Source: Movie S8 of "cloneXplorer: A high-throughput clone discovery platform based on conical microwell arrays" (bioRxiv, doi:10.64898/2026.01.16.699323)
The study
The authors build an instrument combining incubator, microscope and cell picker. Cells settle into conical microwells (65 µm bottoms, 130 µm centre to centre), are imaged live, and chosen wells are emptied with a computer-guided steel needle (about 110 µm wide).

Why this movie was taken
It documents one microwell in the cell line test, in which human leukaemia cells, mCherry-K562 (red) and NALM6-GFP (green), were mixed and seeded sparsely. The text indicates a K562 example. It covers about 3 days of culture, then picking, with images before and after. The main view is the brightfield array; a green box marks the selected microwell. Top insets enlarge it: Brightfield, GFP, TXR (presumably the mCherry channel), Overlay, and Annotated (red outline: software cell mask). In picking views the green box is the target well and the red box the detected needle tip. Imaging was every 4 h in this experiment; the printed number (0.9 at the start) has no unit. Picking views show no clock. Scale bar 200 µm.

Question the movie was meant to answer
What happens to the contents of the selected microwell during culture, and during and after picking?

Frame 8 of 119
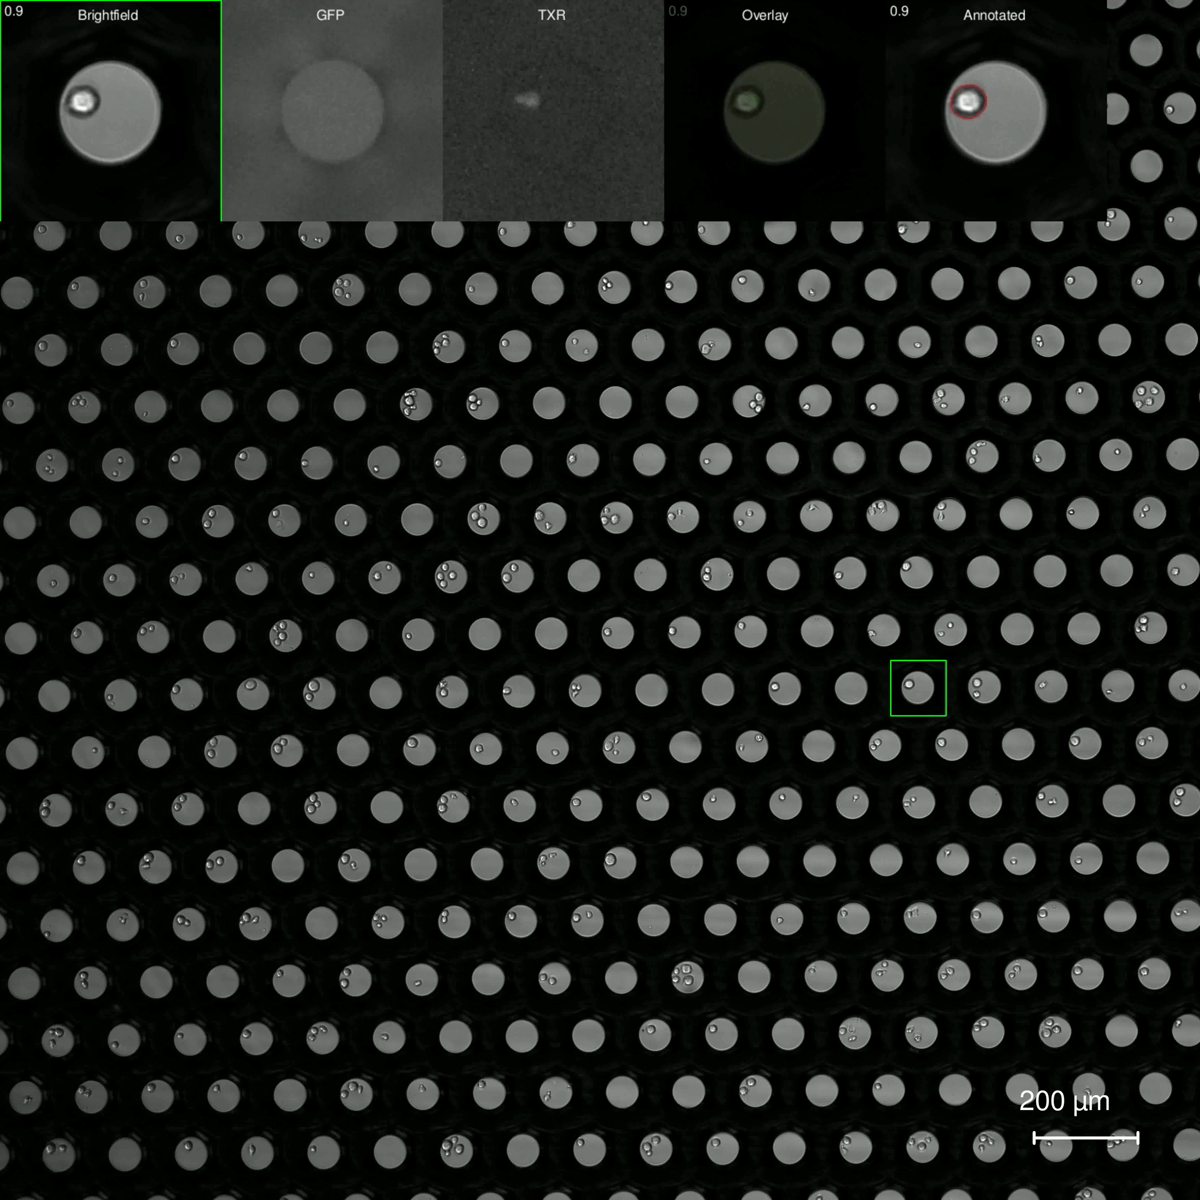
The selected microwell holds one founder cell at the start of culture, so any colony that grows from it should be a clone, provided no cell is hidden or drifts in. The cell is rounded and refractile, about 20 µm across, and lies near the well's edge with a single mask outline around it. A weak, compact TXR signal coincides with the cell, while GFP shows nothing above the glow of the well. This fits mCherry-K562 rather than NALM6-GFP, although the dim signal makes the call modest from this frame alone.

K562 is a chronic myeloid leukaemia line driven by BCR-ABL, and NALM6 is a B-cell precursor leukaemia line. Both grow in suspension without needing attachment, so gravity and the sloping walls, rather than adhesion, probably keep each cell and its daughters together. In ordinary culture K562 divides about once a day, so three days could allow roughly three divisions if isolation does not slow it.

Neighbouring wells hold no cells, one or several, as expected from random sparse settling; some small, irregular bodies may be dying cells or debris. The experiment will test whether this founder survives, proliferates and keeps its reporter, and whether the needle removes its progeny without disturbing neighbouring wells.

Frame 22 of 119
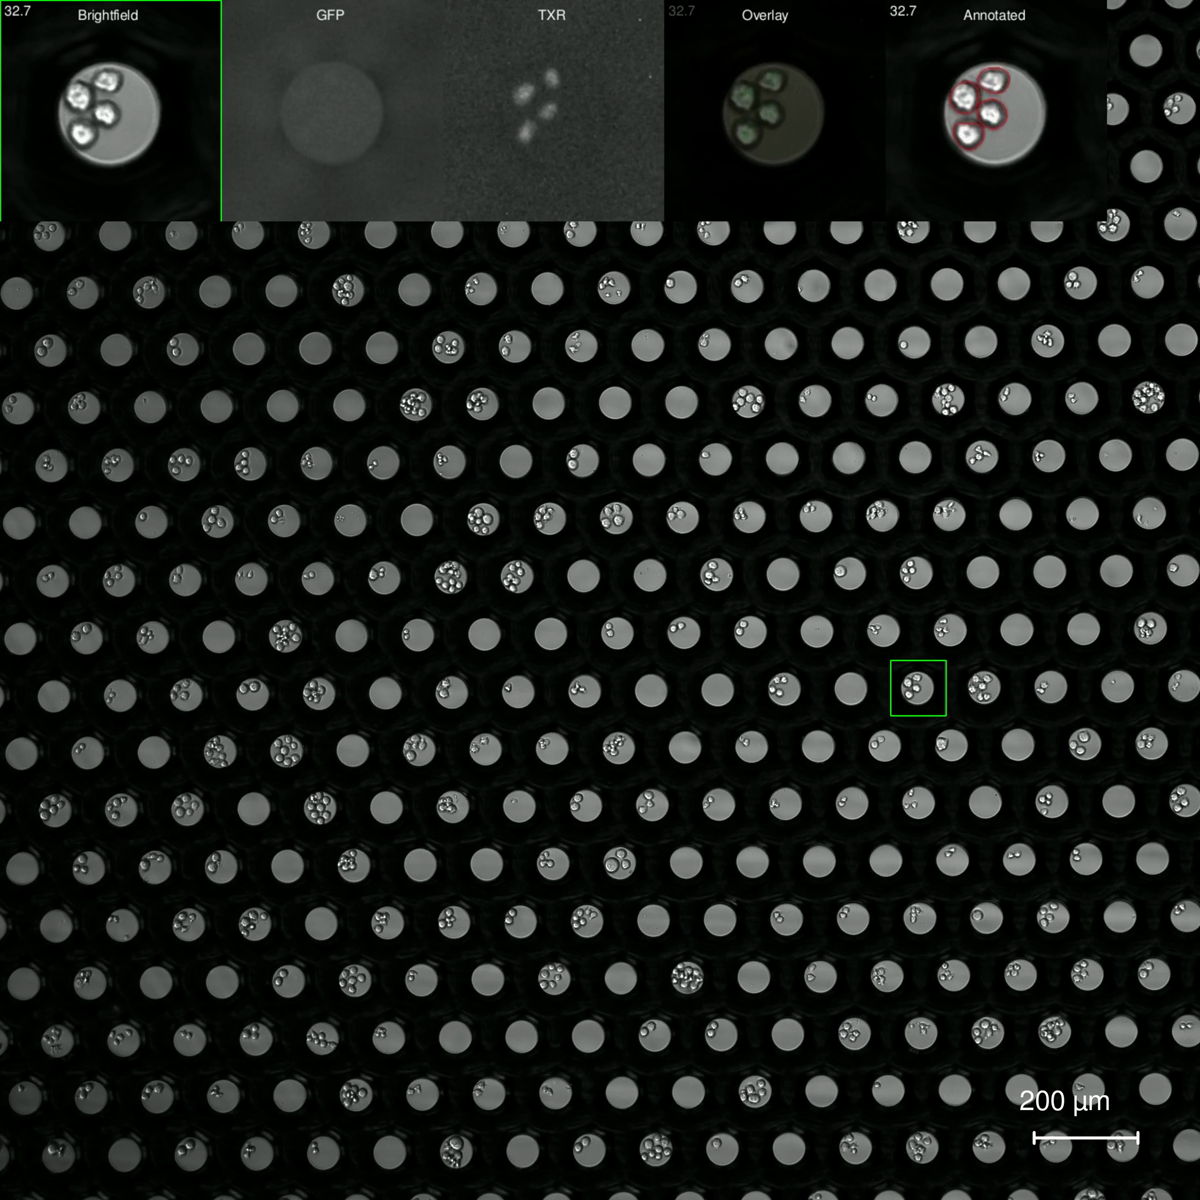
The founder has gone through two rounds of division, and its four descendants now form a small clone lying together on one side of the well. It was still single at 2.4 but already a pair at 3.9, so it was close to division when imaging began. The pair lasted through 18.3, four cells were present by 23.1, and there are still four at 32.7. With the clock very probably in hours, both daughters completed a cycle in about 14 to 21 h, so isolation has not stalled growth. The present pause in number is probably interphase, with the cells regrowing before their next division.

Each cell carries its own TXR spot, clearer than the founder's, while GFP stays at background. This strengthens the mCherry-K562 call and suggests that ongoing mCherry synthesis at least offsets its halving at each division.

Many occupied neighbours also expand, while some single cells do not, and one small cell shrinks and fades, probably by dying. A frayed outline is not by itself a sign of death: the single cell diagonally next to the clone looked ragged at 18.3 and rounded up again afterwards. Across the field, wells that began empty are still empty, which argues against cells drifting in.

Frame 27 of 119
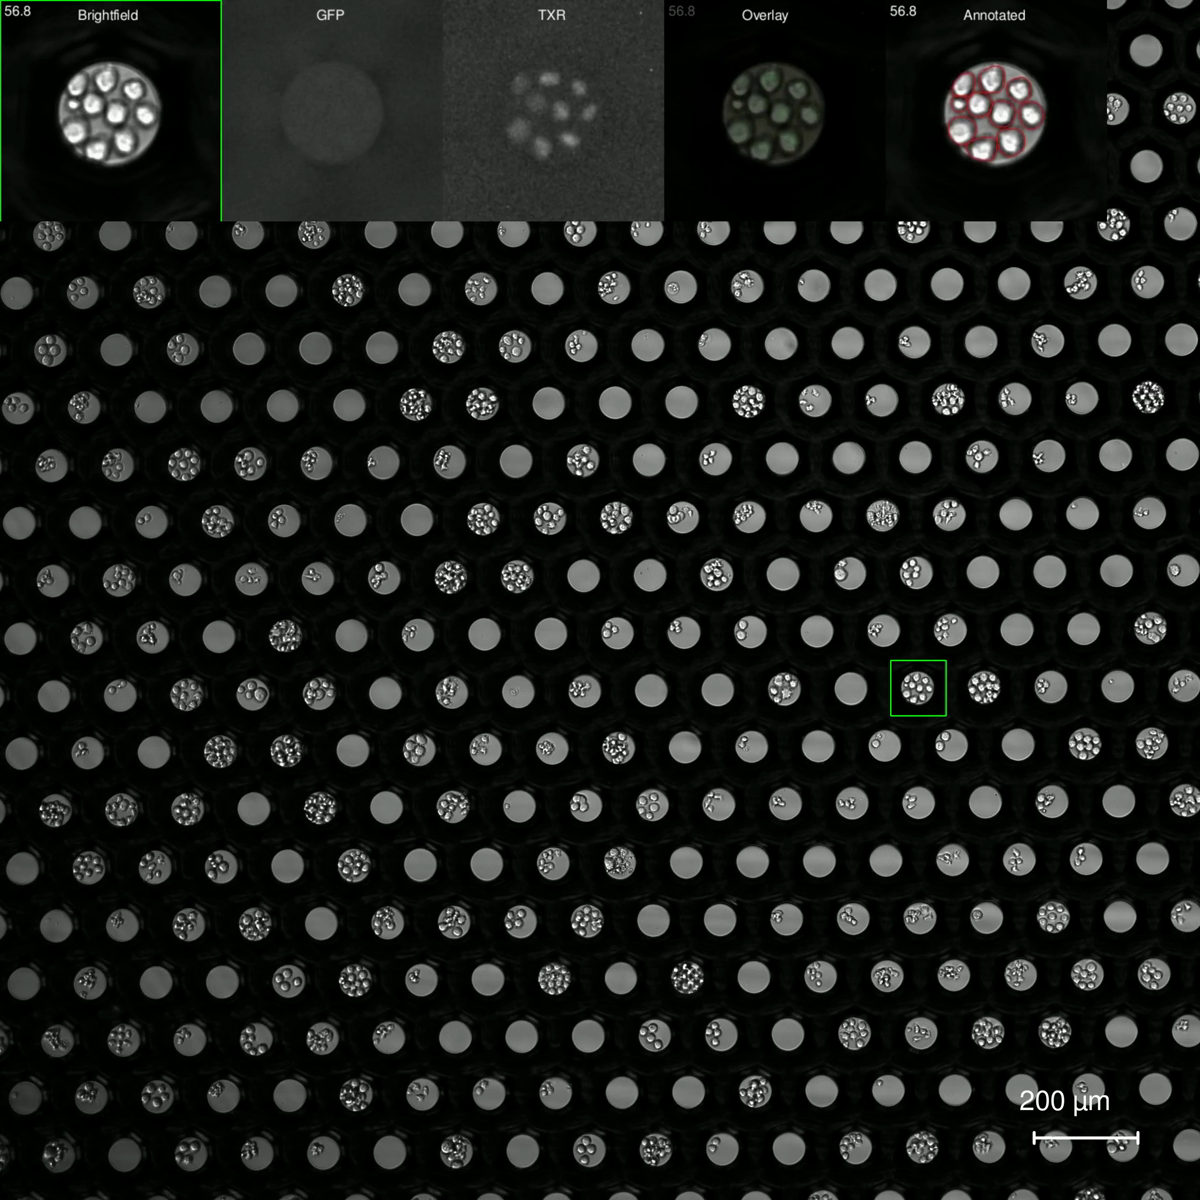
The clone has gone through a third round of division, with the four cells becoming nine that now cover most of the well floor. The divisions are staggered: five cells at 37.5 and still five at 42.3, then eight at 47.1 and eight at 51.9. Sister lineages have therefore lost strict synchrony, as expected when each cell's cycle length varies, although most of the round fell within one interval. At 42.3 two cells are clearly larger and rounder, with broader, more diffuse TXR signal, probably swollen for mitosis; by the next image the clone has gained three cells. The earlier pause was therefore interphase. With the clock very probably in hours, doubling from four to eight took roughly a day. The ninth cell means the fastest lineage has begun a fourth round, and one enlarged cell at 51.9 is a candidate for its parent. A much smaller bright body between the cells is also outlined by the software, but it has no TXR signal and is probably debris or a cell fragment rather than a tenth cell.

Every full-sized cell carries TXR signal and GFP stays at background, so mCherry expression is inherited through the clone. The one empty well directly beside the clone, and empty wells across the field, stay empty, consistent with growth by division. Other wells range from crowded to barely expanded, so proliferation varies strongly between founders, though founder number and cell line probably contribute.

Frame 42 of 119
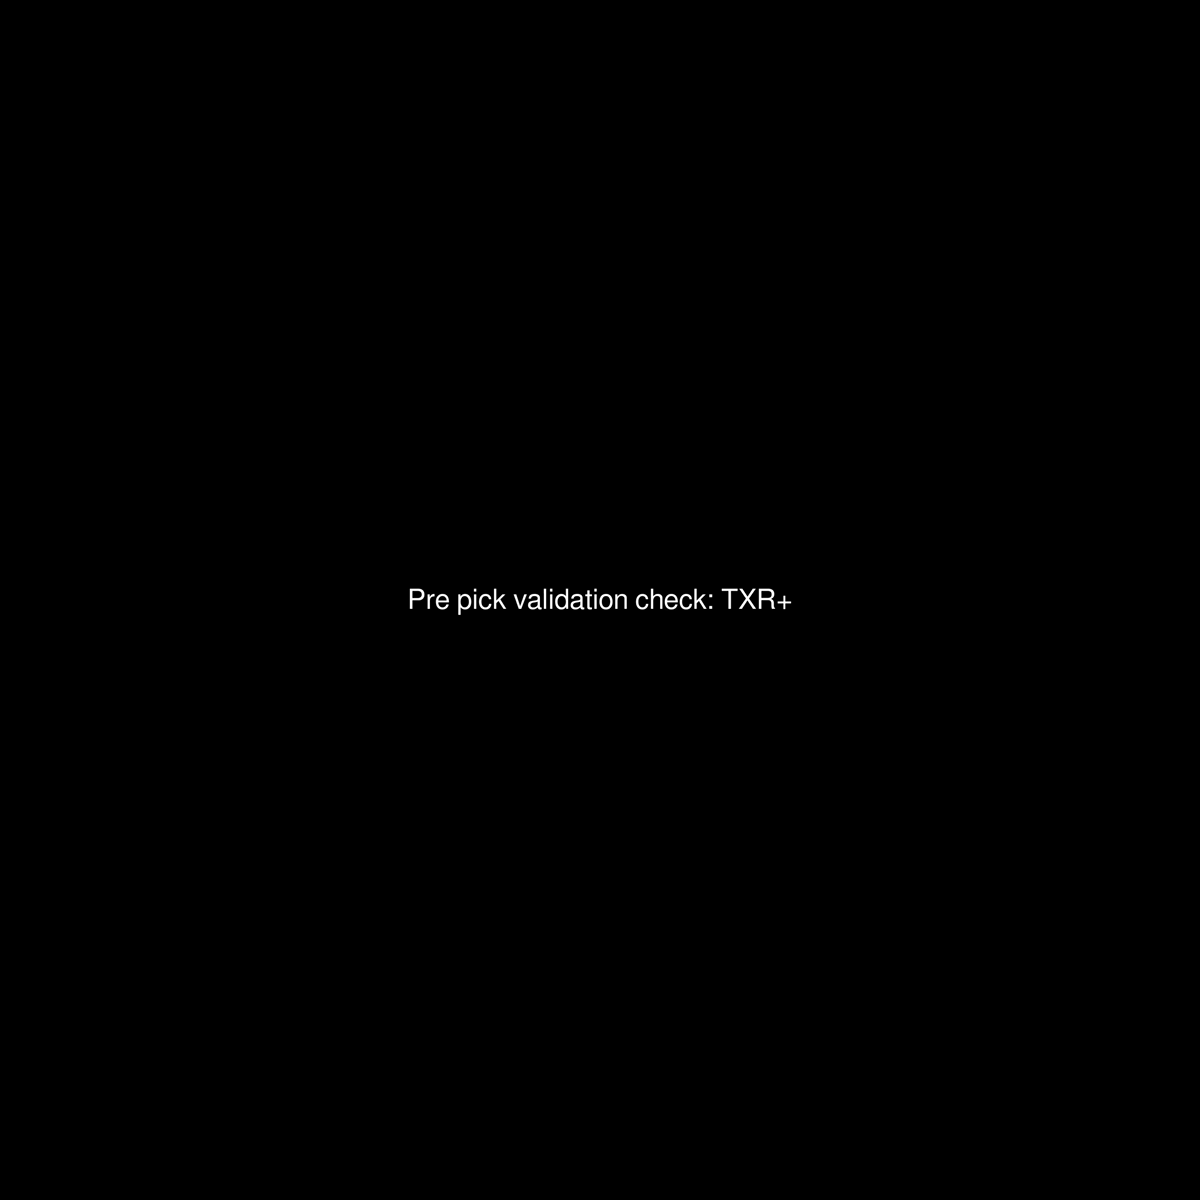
The clone is being checked for identity before it is picked, and the GFP test supports it being a pure K562 population. In the field-wide GFP view, the selected well stays at the level of an empty neighbour while many other wells hold strongly fluorescent cells. The imaging can therefore detect NALM6-GFP readily, so the clone's lack of signal is unlikely to reflect poor sensitivity. It also makes a bright NALM6 cell hidden among the colony unlikely, though a cell that had lost GFP would escape this test.

Three of the six wells touching the target hold GFP-positive cells: two on one side, with small groups, and the crowded well next door, where a compact group sits in one part of the floor. That crowded well was founded by at least two cells, one large and one small, so a second line there is no surprise. NALM6 cells thus appear to sit one well spacing from the target on several sides, so picking will have to avoid carrying them over.

The current frame only announces the TXR check, so mCherry positivity still rests on the earlier culture images. No new brightfield view shows whether the clone has grown further.

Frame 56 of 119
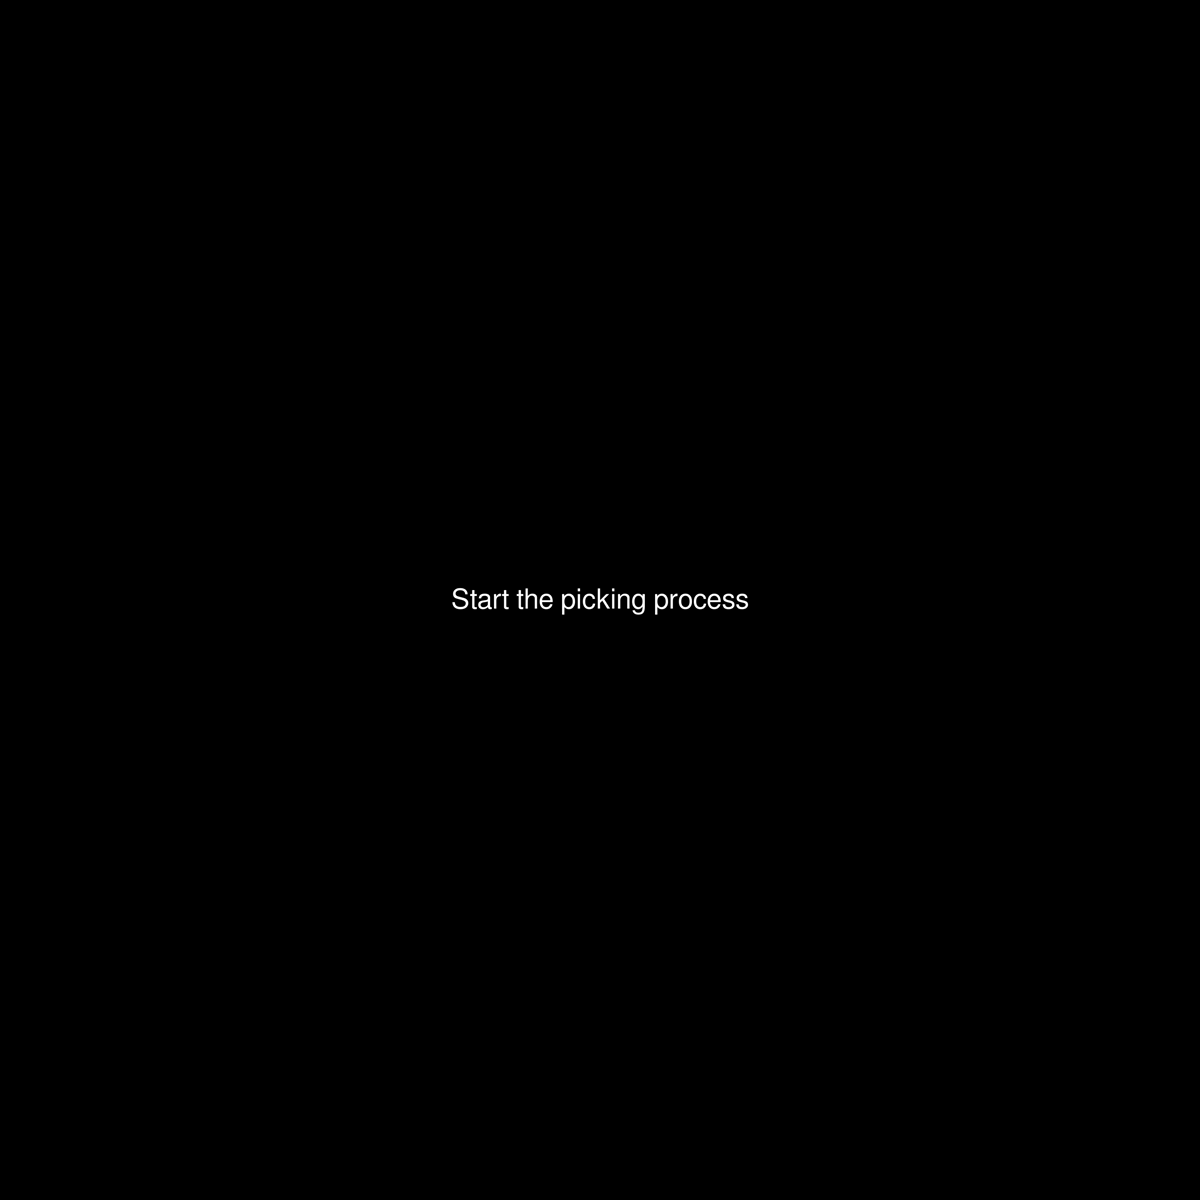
The clone passes the second identity test: its cells express mCherry, which with the absent GFP makes the mCherry-K562 call much firmer. In the TXR view the selected well holds a cluster of about twelve spots, three or so more than the nine cells of the last culture image. The clone has therefore probably continued its fourth round of division since then, although overlapping cells make the count approximate and the time elapsed is not shown.

The clone is a fairly dim expresser. Its spots are fairly even and mostly below the typical brightness in the field, while some wells hold far brighter cells, including one with only four, so brightness does not simply follow cell number. Expression level is probably inherited within each lineage, perhaps set by where and how many times the reporter integrated. This would also fit the founder's weak signal.

Three adjacent wells also contain TXR-positive cells. Two of them hold only a few dim ones. The third is the crowded, partly GFP-positive neighbour, where the TXR and GFP cells occupy different parts of the same floor, so it holds both lines. Carry-over could therefore add foreign K562 as well as NALM6. Picking is announced, but no removal is visible yet.

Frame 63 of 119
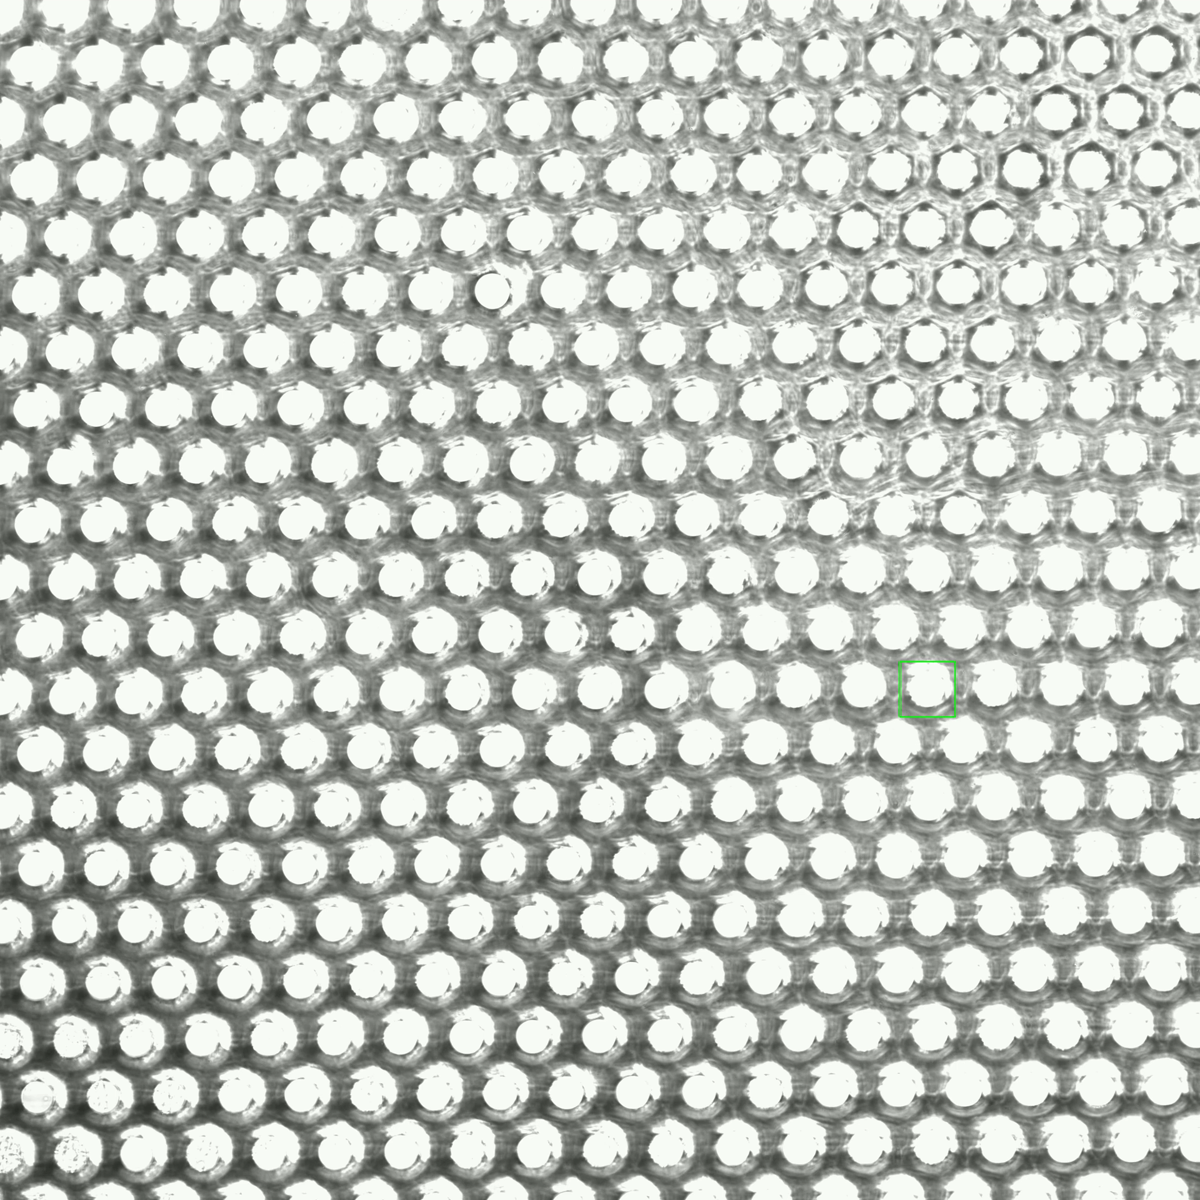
The clone is presumably still resting in its well, awaiting the needle: the target is marked, but no needle tip has been detected and nothing has visibly been removed. The bright, featureless well floor should not be read as cell loss, because neighbouring wells look equally blank and this exposure saturates their interiors. This view therefore cannot show the colony's size, viability or any growth since the last culture image, nor confirm that the cells stayed put as the plate was readied for picking.

K562 cells grow in suspension, so weak attachment probably makes the colony easy to draw up without enzymes. The same looseness leaves it vulnerable to stray flow, which could lift cells out or carry neighbours in. The roughly 110 µm needle nearly spans the 130 µm well spacing, so removing this clone alone will depend on accurate alignment and flow confined to the target. The surrounding array looks intact, giving a baseline for the walls but not for neighbouring cells.

